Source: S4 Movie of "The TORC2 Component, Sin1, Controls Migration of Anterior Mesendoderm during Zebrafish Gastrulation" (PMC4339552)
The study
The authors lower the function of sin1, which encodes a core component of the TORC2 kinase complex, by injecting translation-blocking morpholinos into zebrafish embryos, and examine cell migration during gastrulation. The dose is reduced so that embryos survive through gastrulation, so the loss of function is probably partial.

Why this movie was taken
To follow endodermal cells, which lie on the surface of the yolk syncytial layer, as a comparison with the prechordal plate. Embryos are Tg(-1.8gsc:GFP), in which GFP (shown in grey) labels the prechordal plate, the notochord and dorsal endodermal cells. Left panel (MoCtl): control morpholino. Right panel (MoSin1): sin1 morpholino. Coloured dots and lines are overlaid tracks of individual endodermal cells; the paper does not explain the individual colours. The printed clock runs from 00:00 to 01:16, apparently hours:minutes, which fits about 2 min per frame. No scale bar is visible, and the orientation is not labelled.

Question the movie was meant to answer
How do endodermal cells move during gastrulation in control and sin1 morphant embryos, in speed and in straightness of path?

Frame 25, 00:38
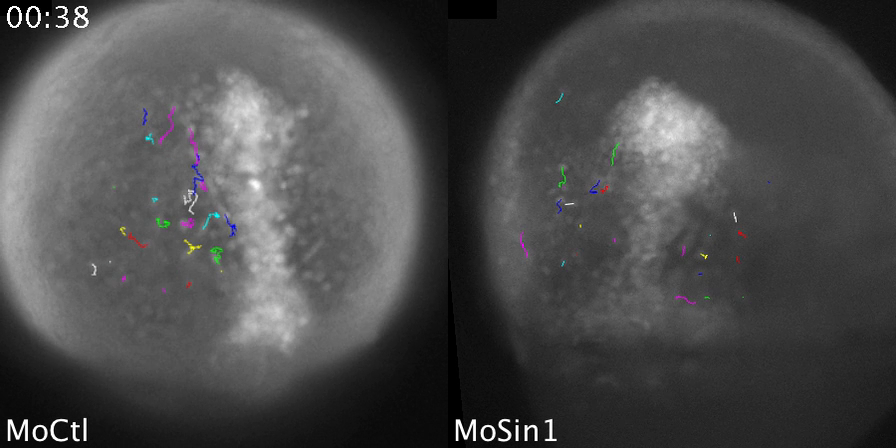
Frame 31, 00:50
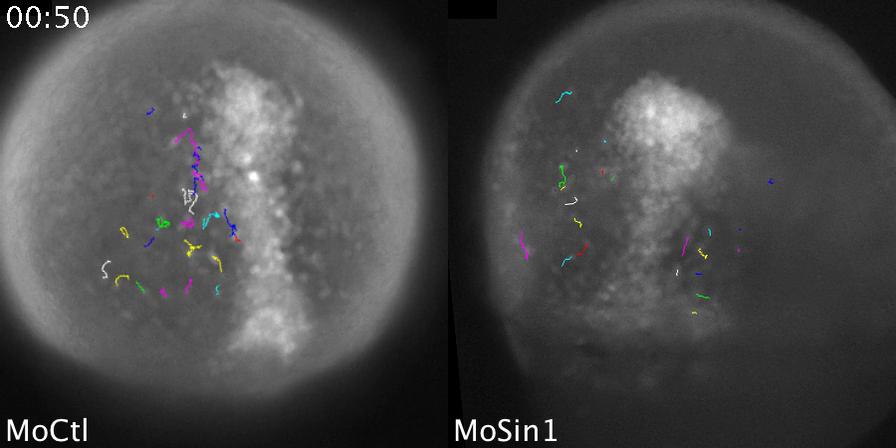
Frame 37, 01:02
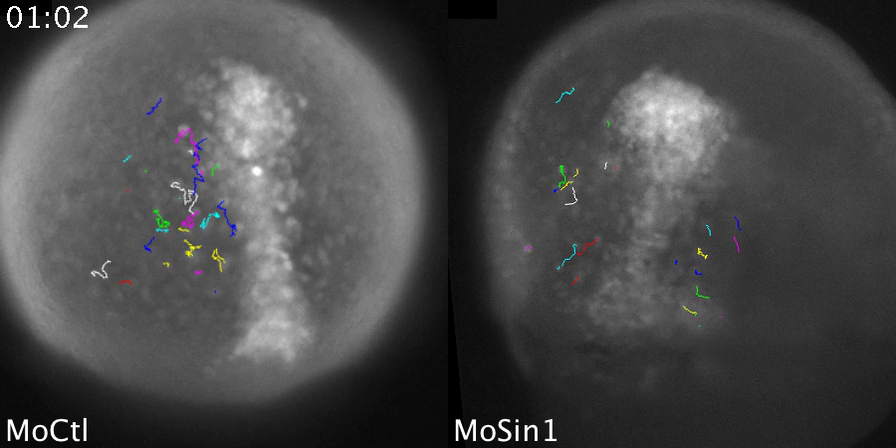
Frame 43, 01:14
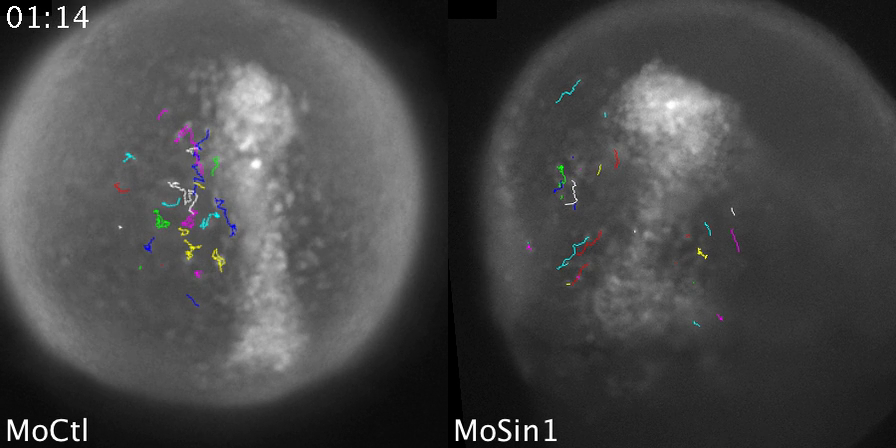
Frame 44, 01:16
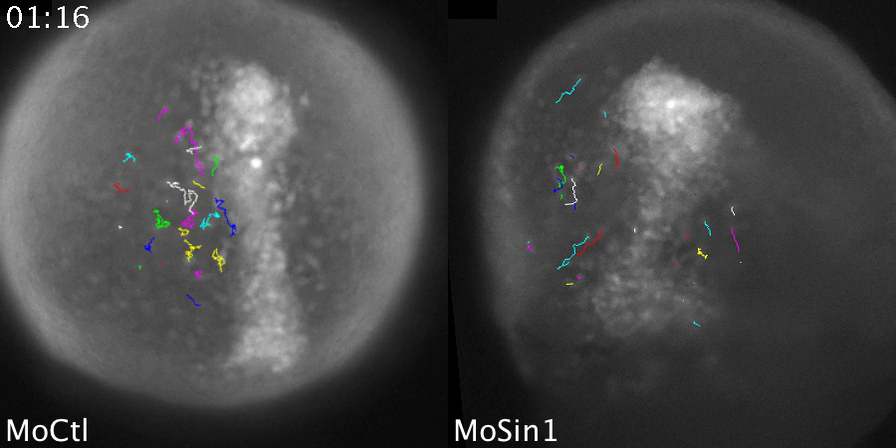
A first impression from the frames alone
The control plate closes up from behind: its rear keeps advancing after its front has nearly stopped. Seen: from about 00:40 the plate's front edge gains little, while the bright spot just behind the plate keeps moving animalward. The distance between them shrinks, and the plate changes from an elongated wedge into a rounded disc with a clear waist behind it by about 01:06. Inference: the slowing noted for the front is not a halt of the whole axis. Either the plate compacts like a cohesive aggregate, or the extending notochord pushes into it while the front is blocked or loses its cue. Front displacement alone would then misstate plate migration, and the control/morphant lag depends on which edge is measured. The morphant plate instead stays broad. Embryo rolling or the curvature of the limb could foreshorten the front and mimic part of this.

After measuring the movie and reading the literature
Fish head tissue: rear late outpaces its front
In one of two control zebrafish embryos filmed, the leading tip of the tissue that runs ahead of the future backbone seems to stop advancing in about the last quarter hour while its rear keeps moving, shortening it by up to about 8 percent, and another laboratory had already measured rear cells overtaking front cells.

What is missing comes first. The effect appears in 1 of 2 control embryos, does not repeat in the other testable control (S1), and rests on the last 16 minutes of one flat image series. No cells were followed in depth and nothing tests force.

The prechordal plate leads the zebrafish axis toward the animal pole, with the extending notochord behind it. The first reader saw the control plate's front nearly stop from about 00:40 while its rear kept coming. The late part is in the pixels; the timing is not. Until about 01:04 the distance from front edge to bright spot stayed near 95-96 px, and for the first 18 minutes the front was, if anything, faster. Afterwards the front stood still and the distance fell to 87 px. Texture motion agrees: none or slightly backward at the front, 0.7-0.9 px per frame forward toward the rear.

The size is uncertain. In the last 8 minutes the spot outran the tissue on all four sides, and tissue on its right hardly moved. Eight percent is therefore an upper figure. A faint tip on the left faded from view, which accounts for some of the rounding, and mean width barely changed.

Other artefacts do not make the effect. The panel jumps between frames 35 and 36, but the distance is the same across it. The embryo turns slowly in the image plane, shifting front and rear about equally. Correcting for curvature keeps the change.

Forward speed declines from the plate/notochord junction back through the notochord and reverses near the margin. That much is seen. That extension drives the late advance is inferred. Pulling by a compacting plate remains possible: published ablation at the border slows notochord cells.

In S1 the control front still moves about 1.3 px per frame at its end, perhaps at an earlier stage. S2 and S3 show only the plate. The S4 morphant front does not stall, but it is also delayed, so no sin1 effect can be claimed. The suggestion that the reported lag depends on the edge chosen is not supported: the paper worked in the first half of gastrulation and also tracked cells throughout the plate.

The source paper does not report the shortening, though it proposes that notochord extension may displace the plate. A 2025 study states that rear mesendoderm cells eventually exceed front cells in wild type. What is left is a small, late, single-embryo view of known behaviour.

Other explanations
1. Compaction of a cohesive aggregate, rear drawn forward (about 25%). For: rounder late outline; published ablation at the border leaves a gap and slower notochord cells, which fits pulling by the plate. Against: width barely changes and motion is graded into the notochord. Not excluded.
2. The front dips out of focus or dims (about 25%). For: the left tip fades. Against: middle and right edges stay put, and front texture is still. Depth cannot be checked.
3. Curvature and embryo turning alone (about 5%). Arc-length correction keeps the late change; turning adds nearly equal offsets at front and rear; front-to-spot distance is unchanged across the f35-36 jump (95.5 to 95.6).
4. The spot moves relative to its neighbours. Partly true: it outruns them in f40-44 and the right neighbour hardly moves. This weakens the size of the effect, not the texture difference at y140.
5. A control/morphant lag that depends on the edge chosen. Not supported, not fully tested: morphant y80 -0.86 and y160 -1.23 in f36-44 become nearly equal after curvature correction with an approximate sphere (inference). The paper's plate analysis is from the first half of gastrulation.

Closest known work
PMC12227548 (opened, passages), nearest: in wild-type zebrafish mesendoderm, rear cell velocity increases over time and eventually exceeds front velocity (its Supplementary Fig 2g, not seen). Same tissue and sign; it is cell-level and concerned with neural plate folding. Left over here: mild shortening of the plate, in one embryo.
PMC7609436 (opened): spherical flow analysis of gsc:GFP from 5 to 8 hpf finds leaders faster than the trailing notochordal plate, the opposite sign earlier; border ablation slows notochord cells.
PMC6365057 (opened, passages): plate length-to-width ratio and plate-notochord distance at bud stage; wild-type plate 2-3 um/min; fz7 mutant plates slow and are longer.
PMC4339552 (source, opened): proposes notochord displacement of the plate.

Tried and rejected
Flow windows overlapping drawn tracks gave false near-zero speeds (y220); repeated with coloured tracks masked and a narrower window. Whole-field registration measured the f35-36 shift poorly (1.1 px), and the rigid 3D rotation fit described that step badly (residual 0.81, halves disagree). S1 flow used whole-pixel matching: control interior speeds are nearly uniform front to rear in f76-93 (-1.18 to -1.47), but morphant interior speeds fall below the drawn front line and were not used. Chained window tracks in f26-35 show the front texture moving less (-3 px) than the edge (11 px), so front texture is not fully reliable then.

